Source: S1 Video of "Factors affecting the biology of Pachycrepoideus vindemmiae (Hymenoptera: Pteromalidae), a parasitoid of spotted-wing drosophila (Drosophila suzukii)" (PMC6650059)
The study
The authors keep adults of the small wasp P. vindemmiae in the laboratory with different supplies of water, honey and host pupae, and measure survival, offspring and the number of fly pupae killed. The wasp is a solitary ectoparasitoid of fly pupae; females can use a pupa to lay an egg or as food.

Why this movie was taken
It illustrates the behaviour of a female wasp with a host, as background to the counts of killed pupae. It is a single view of one female wasp (dark) and one D. suzukii pupa inside its pupal case (amber, partly see-through). No stain, fluorescent marker or genetic change is described; colours are those of the animals and lighting. The green object at the lower edge is not identified. Frame interval, total real time and scale are not given, and many frames in the file are repeats of the one before.

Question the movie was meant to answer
How does the female wasp interact with the host pupa, which parts of her body does she use, and is anything visible through the pupal case?

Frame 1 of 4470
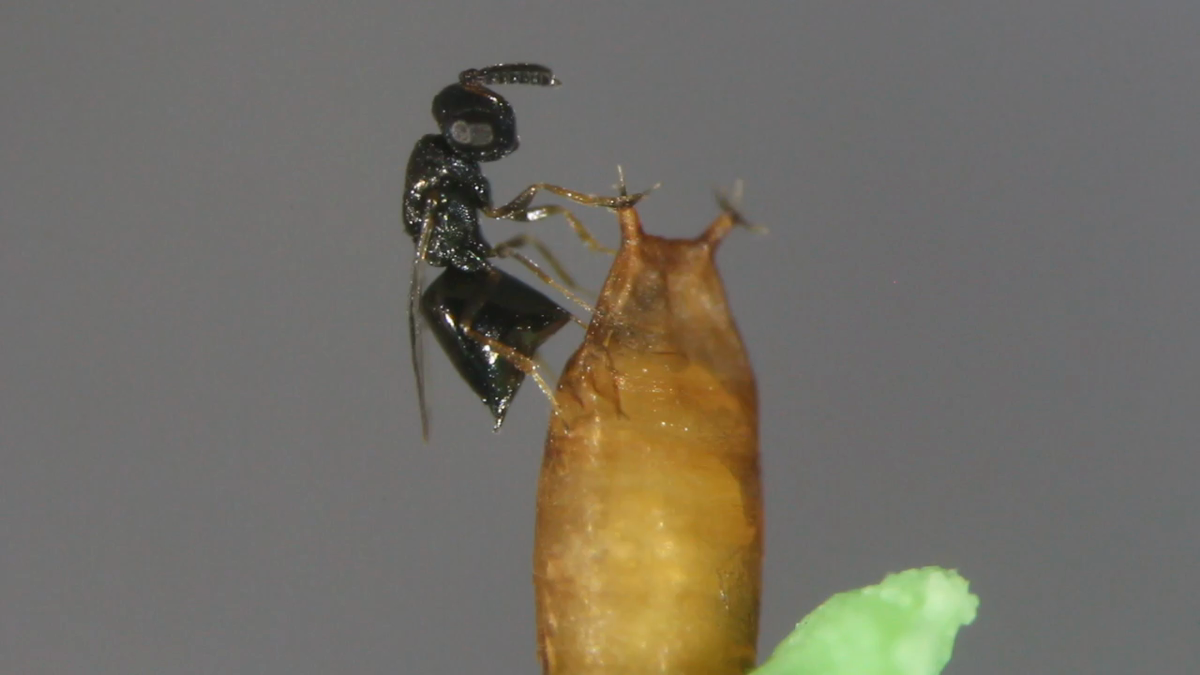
A female *Pachycrepoideus vindemmiae* is gripping a *D. suzukii* puparium, the hardened last larval skin that encloses the fly pupa. She is at its head end, marked by the two stalked, branched anterior spiracles. The pupa fills the lower, yellow part, while the paler region beneath the spiracles appears less filled, suggesting a space between pupa and case.

In parasitoids of this type, the antennae and ovipositor tip carry sensilla used to assess a host. The ovipositor bores through the case, can deliver venom, and either places an egg on the pupal surface or opens a wound for feeding. The larva of this solitary ectoparasitoid then feeds on the pupa from outside. Either use can kill the fly, which is why the study counts dead pupae as well as offspring.

She is already drilling or probing. Her legs brace against the case and one spiracle, her antennae are held clear of the surface, and the underside of her abdomen is drawn into a cone pointing at the host. A fine amber line from the cone to the case is probably the ovipositor shaft, and a thin dark line running on beneath that point, inside the see-through wall, is probably its inserted part. A fainter mark beside it could be a crease. No egg is identifiable, so her purpose, laying or feeding, remains open.

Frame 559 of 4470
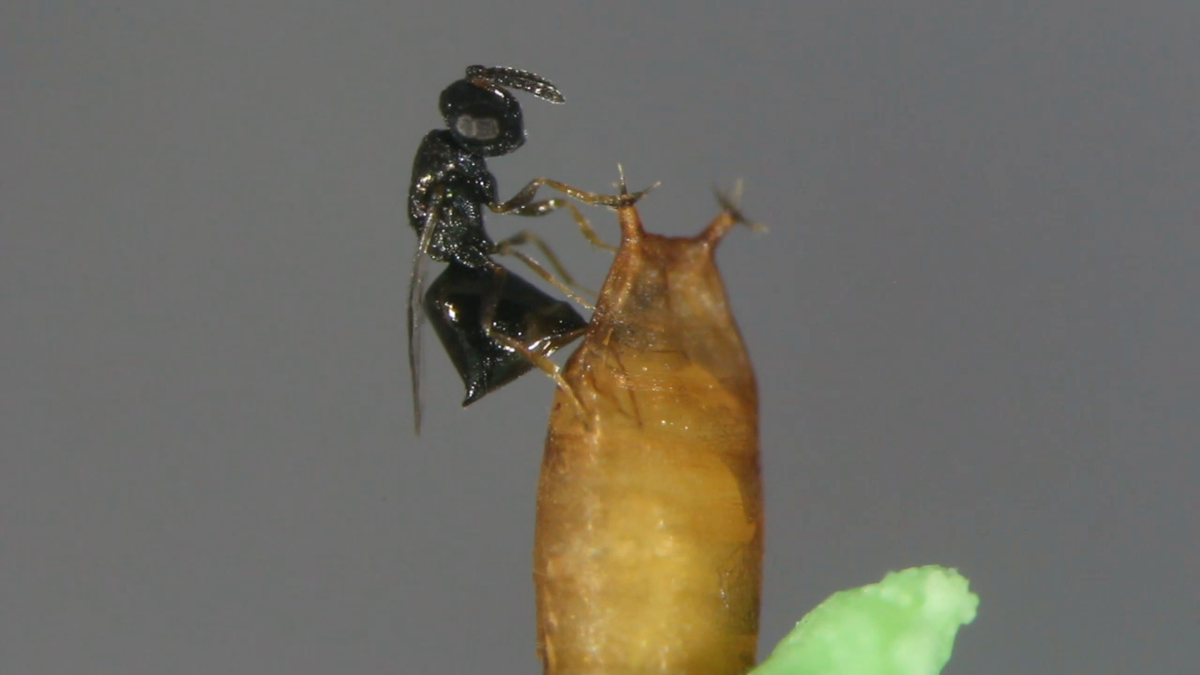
The wasp is stabbing and sweeping her ovipositor through the host, and then parks it only part-way in. She first draws the shaft back slightly; then the cone under her abdomen, which had stood clear of the puparium, closes onto the wall and stays there while the dark line inside the case grows to about twice its shortest length.

She makes several such deep strokes, each followed by a partial withdrawal. Between them the line swings from one side of the hole to the other, and sometimes it bends so that its tip hooks back toward her. Her legs keep their holds, apart from a small shift of the near hind foot, so the line is the shaft itself, not a leg or shadow; a shorter mark beside it never moves and is probably a crease in the case. In the related pteromalid *Lariophagus*, sliding valves steer and bend the shaft, which stabs the host repeatedly and injects venom before the female explores it (PMC10408236), and this sequence looks similar.

In a few frames a dark dot sits part-way along the shaft, perhaps where it enters the pupa. By the end she has drawn back to about three quarters of the deepest reach and become still. No egg or venom can be seen, so laying and feeding both remain possible.

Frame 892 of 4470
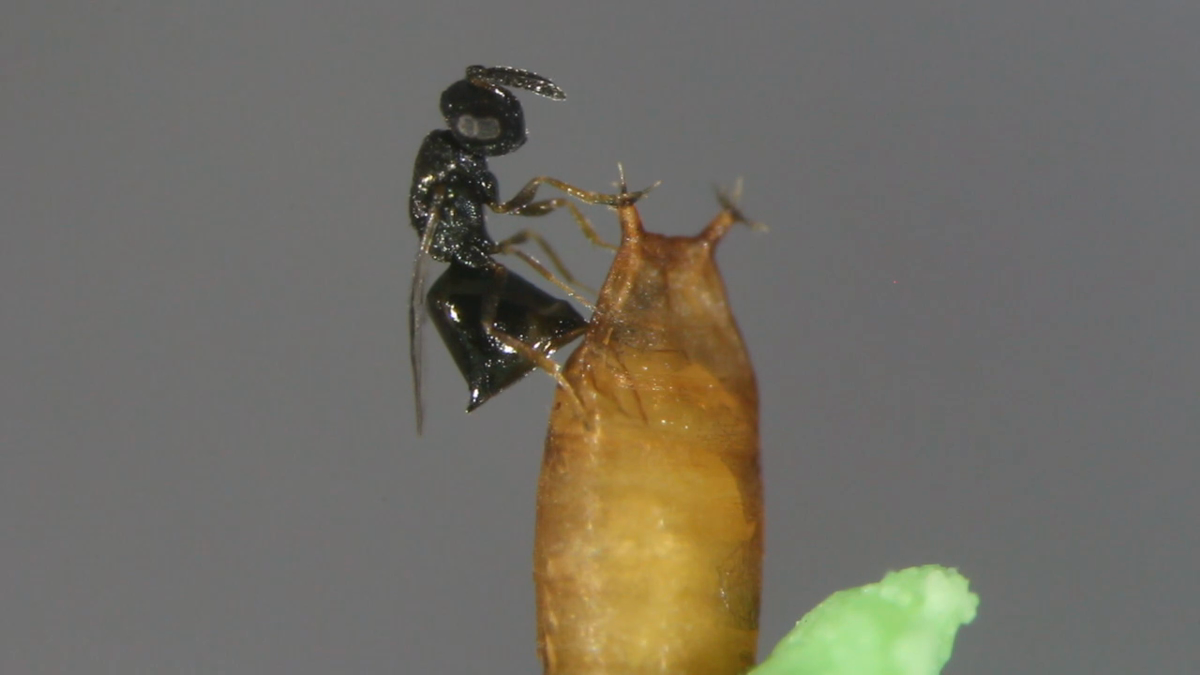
The wasp keeps her ovipositor inserted and barely moves, so this is a sustained hold rather than fresh drilling. Her feet stay locked on the spiracle and case, the abdominal cone remains against the same entry point, and her antennae stay raised off the host. The sensing at this stage is therefore probably done by the ovipositor tip.

The thin dark line inside the case persists below the hole, with only a slight change of angle and no clear further advance. This fits a shaft parked at or near the pupal surface and making small adjustments. Late in the interval the rear tip of her abdomen shifts slightly downward while the cone stays anchored, probably because abdominal muscles are repositioning the ovipositor base.

A quiet hold could accompany venom delivery, sampling or preparation for laying, but none of these can be seen. No egg appears and the pupa shows no visible response, so her purpose is still unresolved.

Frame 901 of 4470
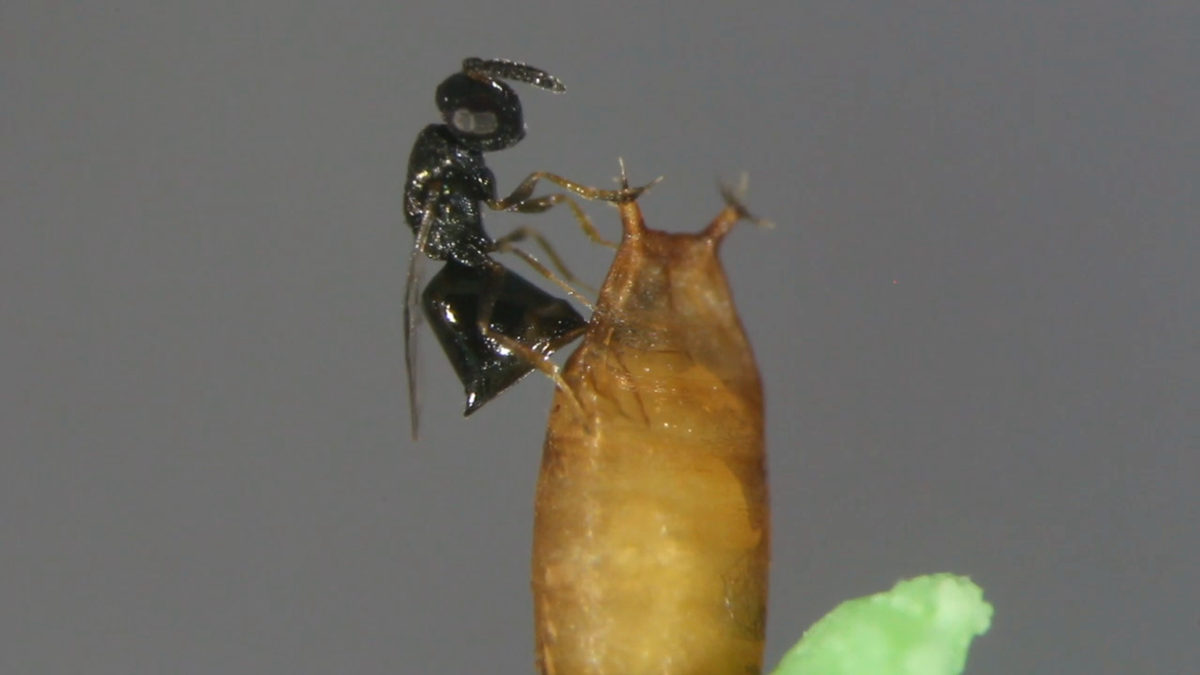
The wasp keeps her ovipositor inserted, and the rear tip of her abdomen carries on the slow sink it began just before, by about another degree, with no drilling stroke. Wasp, puparium and surroundings all become slightly larger together, which points to a change in camera magnification, not a swelling host or an extending abdomen. Allowing for that, her feet keep the same holds on the spiracle and case, the abdominal cone stays against the same entry point, and her antennae remain raised.

The shaft inside the case keeps almost the same length and angle relative to the pupa, so if the abdominal muscles are resetting the ovipositor base, the tip hardly feels it yet. The pupa's outline and the paler space at its head end are also unchanged, and no egg or leaking fluid is visible. This brief interval does not distinguish venom delivery, sampling or preparation for laying, any of which could proceed without visible movement.

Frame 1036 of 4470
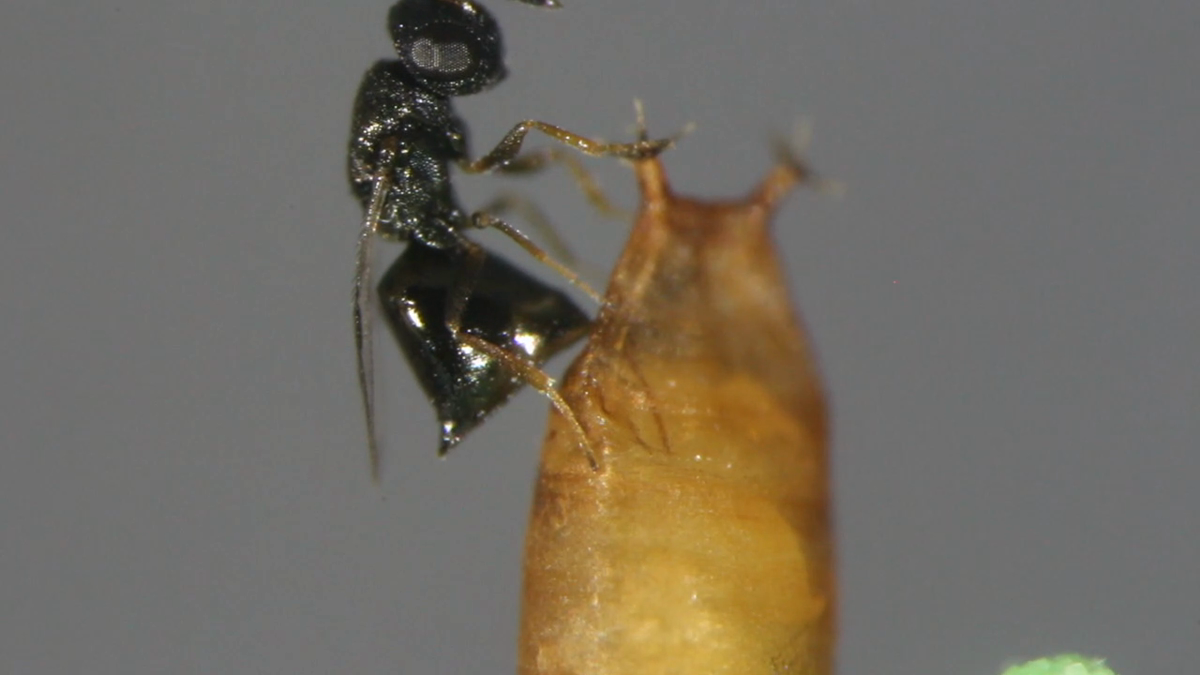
The wasp is tilting her abdomen and very slowly drawing the ovipositor back while she holds on. The camera zooms in further, enlarging wasp and puparium together by about a third. Beyond that, her feet keep their grips, the abdominal cone stays sealed against the same spot, and the antennae remain raised until her head reaches the edge of the view.

The rear tip of her abdomen sinks about four degrees around the anchored cone, continuing the earlier adjustment. The puparium does not turn in the view, so this is her own movement, probably abdominal muscles resetting the ovipositor base. Allowing for the magnification, the shaft inside the case becomes about 5% shorter, a slight retreat of the tip that fits the base rotating away.

The closer view shows the other fine line beside the shaft more clearly; it stayed fixed while the shaft swept past it earlier, so it is probably a crease in the case. No egg, leaking fluid or pupal movement appears, leaving laying and feeding unresolved.

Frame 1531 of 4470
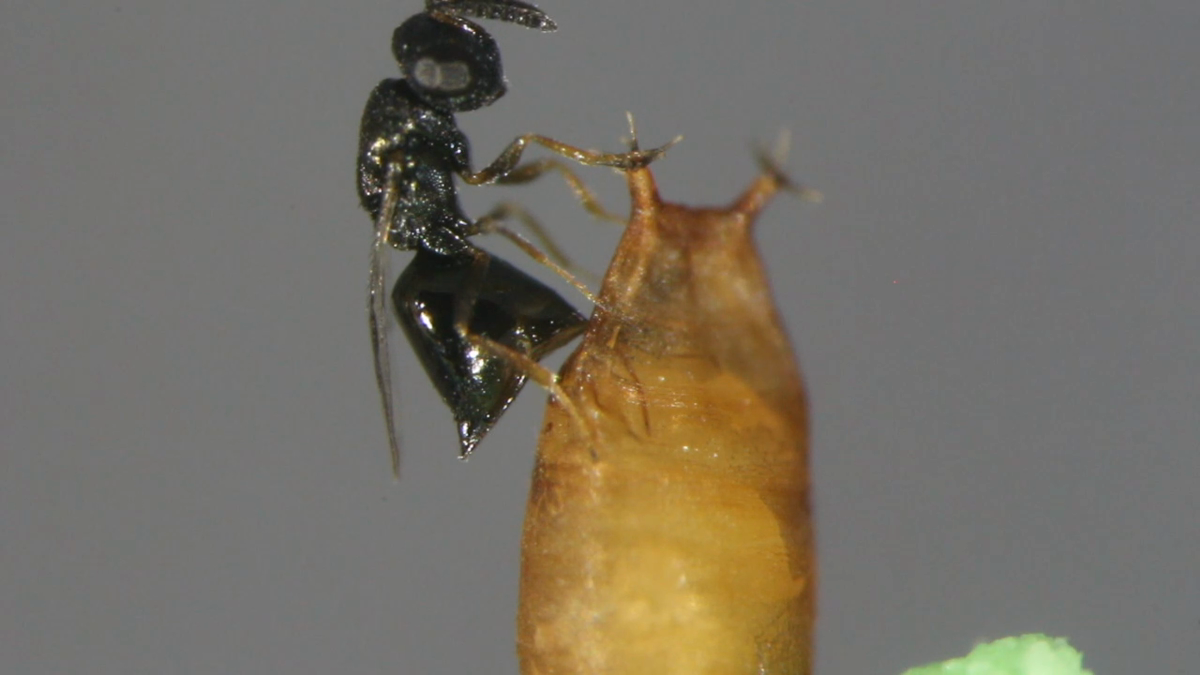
The wasp prolongs her hold while her ovipositor creeps outward. Her feet and abdominal cone keep their places on the case, and her antenna, back in view as the camera pulls out slightly, is still raised clear of the host.

The rear of her abdomen continues its slow tilt, sinking about another six degrees around the anchored cone, mostly in the first half of the interval. Over the same time the shaft inside the case shortens by nearly a tenth, then both level off. The puparium does not turn in the view, so tilt and retreat are probably one movement: abdominal muscles rotate the ovipositor base and the tip is drawn back a little through the host. In an ectoparasitoid such a retreat could bring the tip back toward the pupal surface, where eggs belong, but that is a guess.

Her far fore and middle legs show more clearly, meeting the case above the shaft, and the short mark beside it stays fixed as a crease would. No egg, leaking fluid or pupal response appears, so laying and feeding are still unresolved.

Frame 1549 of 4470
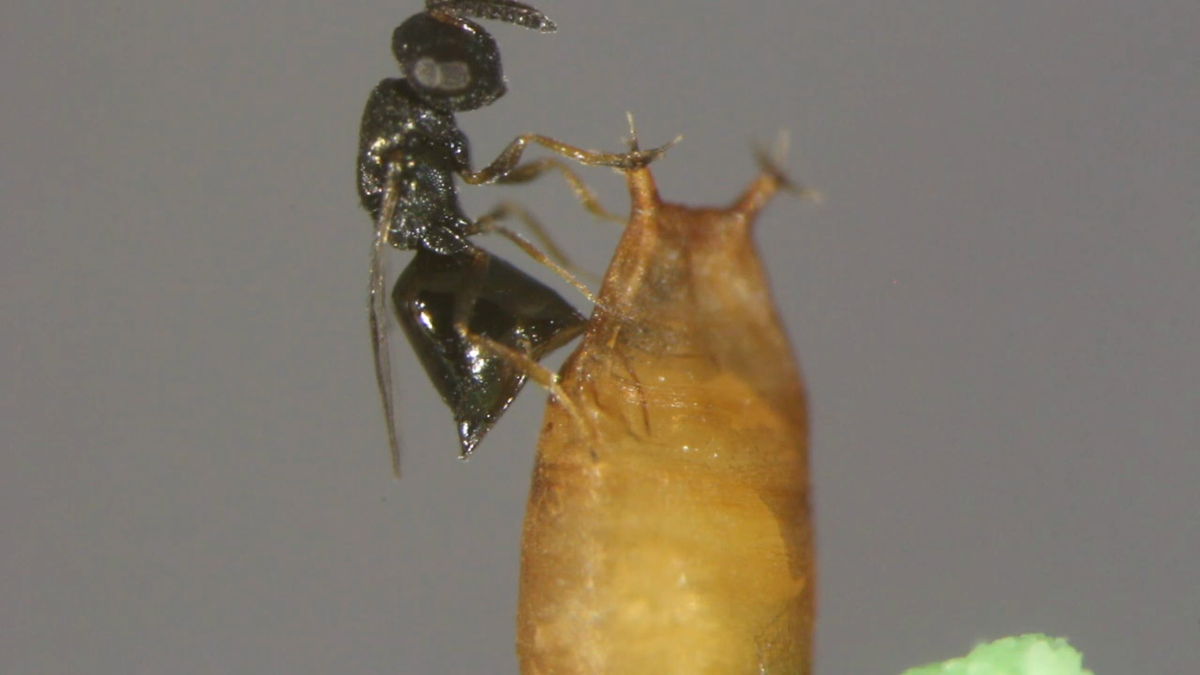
The wasp keeps the same hold, with her ovipositor probably still inserted, and nothing in her posture measurably changes over this short interval. Her feet stay on the spiracle and case, the abdominal cone remains pressed to the same entry point, and her antenna stays raised. The slow tilt of her abdomen has not visibly continued, so the muscles that probably shifted the ovipositor base now seem to be only maintaining its position.

The main dark line inside the case keeps its length and angle, with no sign of probing strokes or withdrawal. The pupa and the space at its head end also look the same; their slightly paler tone is shared with the background and so reflects exposure, not a response of the host. No egg or fluid is visible. Such a brief pause cannot separate venom delivery, sampling, laying or preparation for feeding.

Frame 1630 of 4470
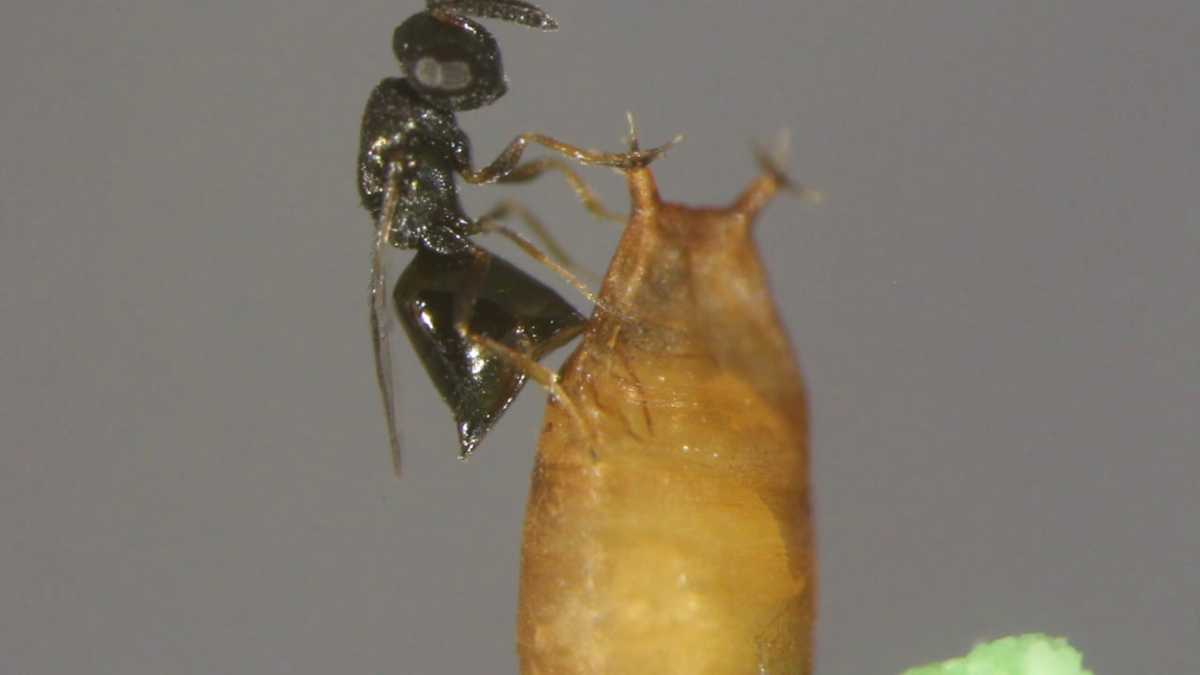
The wasp keeps up the same hold, with her ovipositor probably still in the host, and shows no clear drilling, withdrawal or change of posture. Her feet keep their grips on the spiracle and case, the abdominal cone stays at the same entry point, and the rear of her abdomen keeps its angle. The slow tilt seen earlier therefore still appears to have stopped, with her muscles probably just maintaining the position.

The fine dark lines inside the case also stay in place. Their lower ends look slightly different, but by too little to separate a small movement of the shaft tip from a change in focus or lighting. Any activity now would have to be at the hidden tip or inside her body, such as sampling or venom delivery, and neither can be seen. No egg, leaking fluid or pupal response appears, so laying and feeding both remain possible.

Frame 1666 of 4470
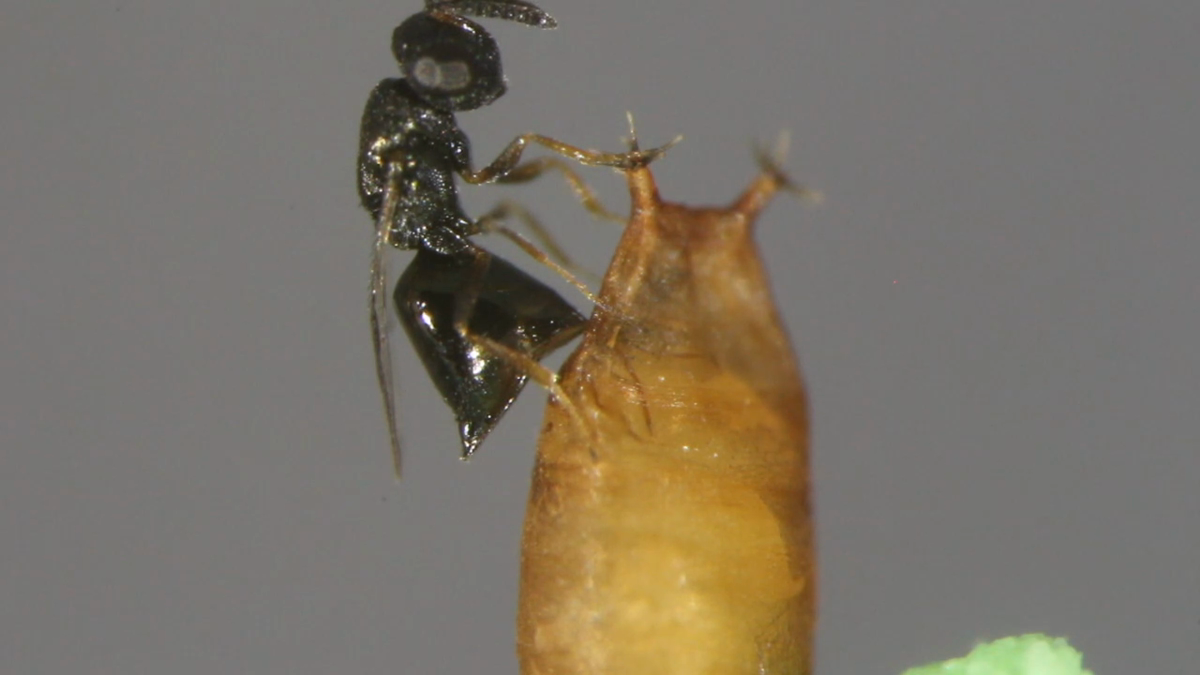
The wasp did not visibly change what she is doing: she holds the same posture, with her ovipositor still in the host. Her feet keep their grips on the spiracle and case, the abdominal cone stays against the entry point, and the rear of her abdomen neither clearly tilts further nor pulses. The shaft inside the case keeps its length and angle, so it is neither probing nor withdrawing.

The muscles that work the ovipositor therefore seem to be holding it in place rather than driving strokes. Sampling or venom release at the hidden tip could continue without outward movement, but that is a guess. The pupa shows no movement, and no egg or leaking fluid appears, so this pause adds nothing to the choice between laying and feeding.

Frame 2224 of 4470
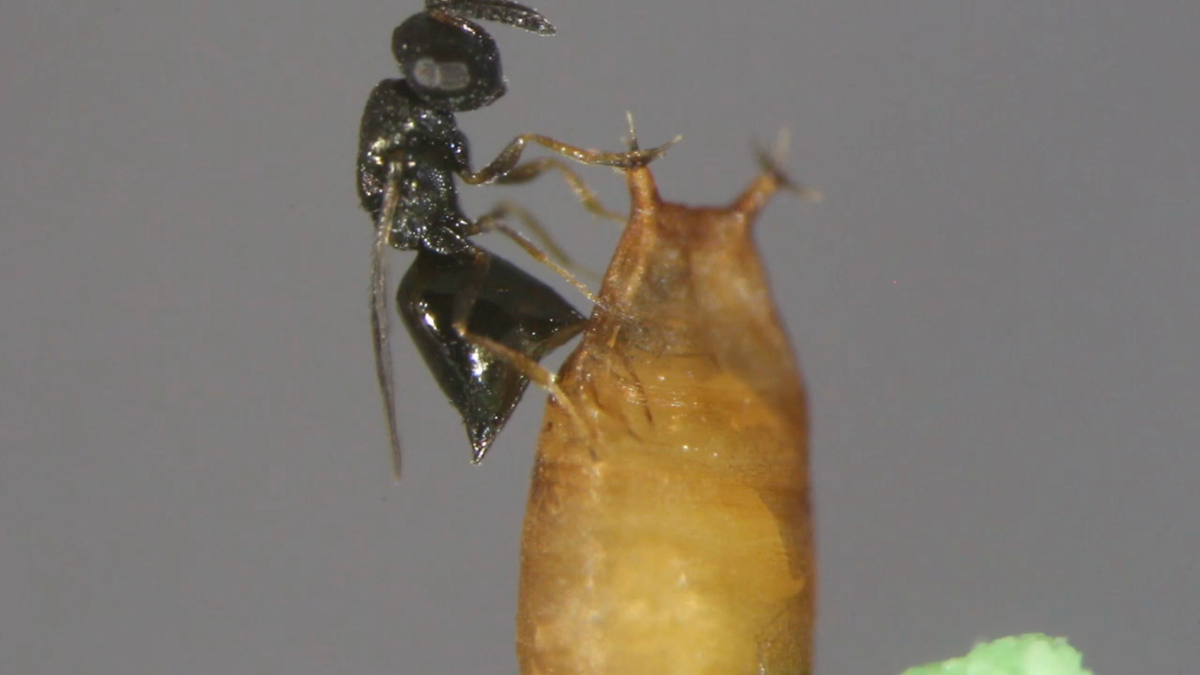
The wasp is adjusting her abdomen again, and her ovipositor slips back a little with it. After holding almost still through the first half of the interval, the rear tip of her abdomen swings about three degrees toward the host, in one quick step and a second smaller one. Her head, thorax and feet and the puparium stay fixed, so a change of view can hardly explain it. This strengthens the idea that abdominal muscles are resetting the ovipositor base, and shows that the tilt I described as stopped had only paused.

The cone stays against the same entry point, so she pivots there. Soon after the first step the shaft inside the case shortens by a few percent and stays shorter, a slight retreat of the tip rather than a withdrawal, while its direction hardly changes. The motion therefore does reach the inserted part, as in her earlier tilts. It could reflect a reset of the shaft or internal preparation for laying, but both are guesses: no egg, fluid or pupal response appears.

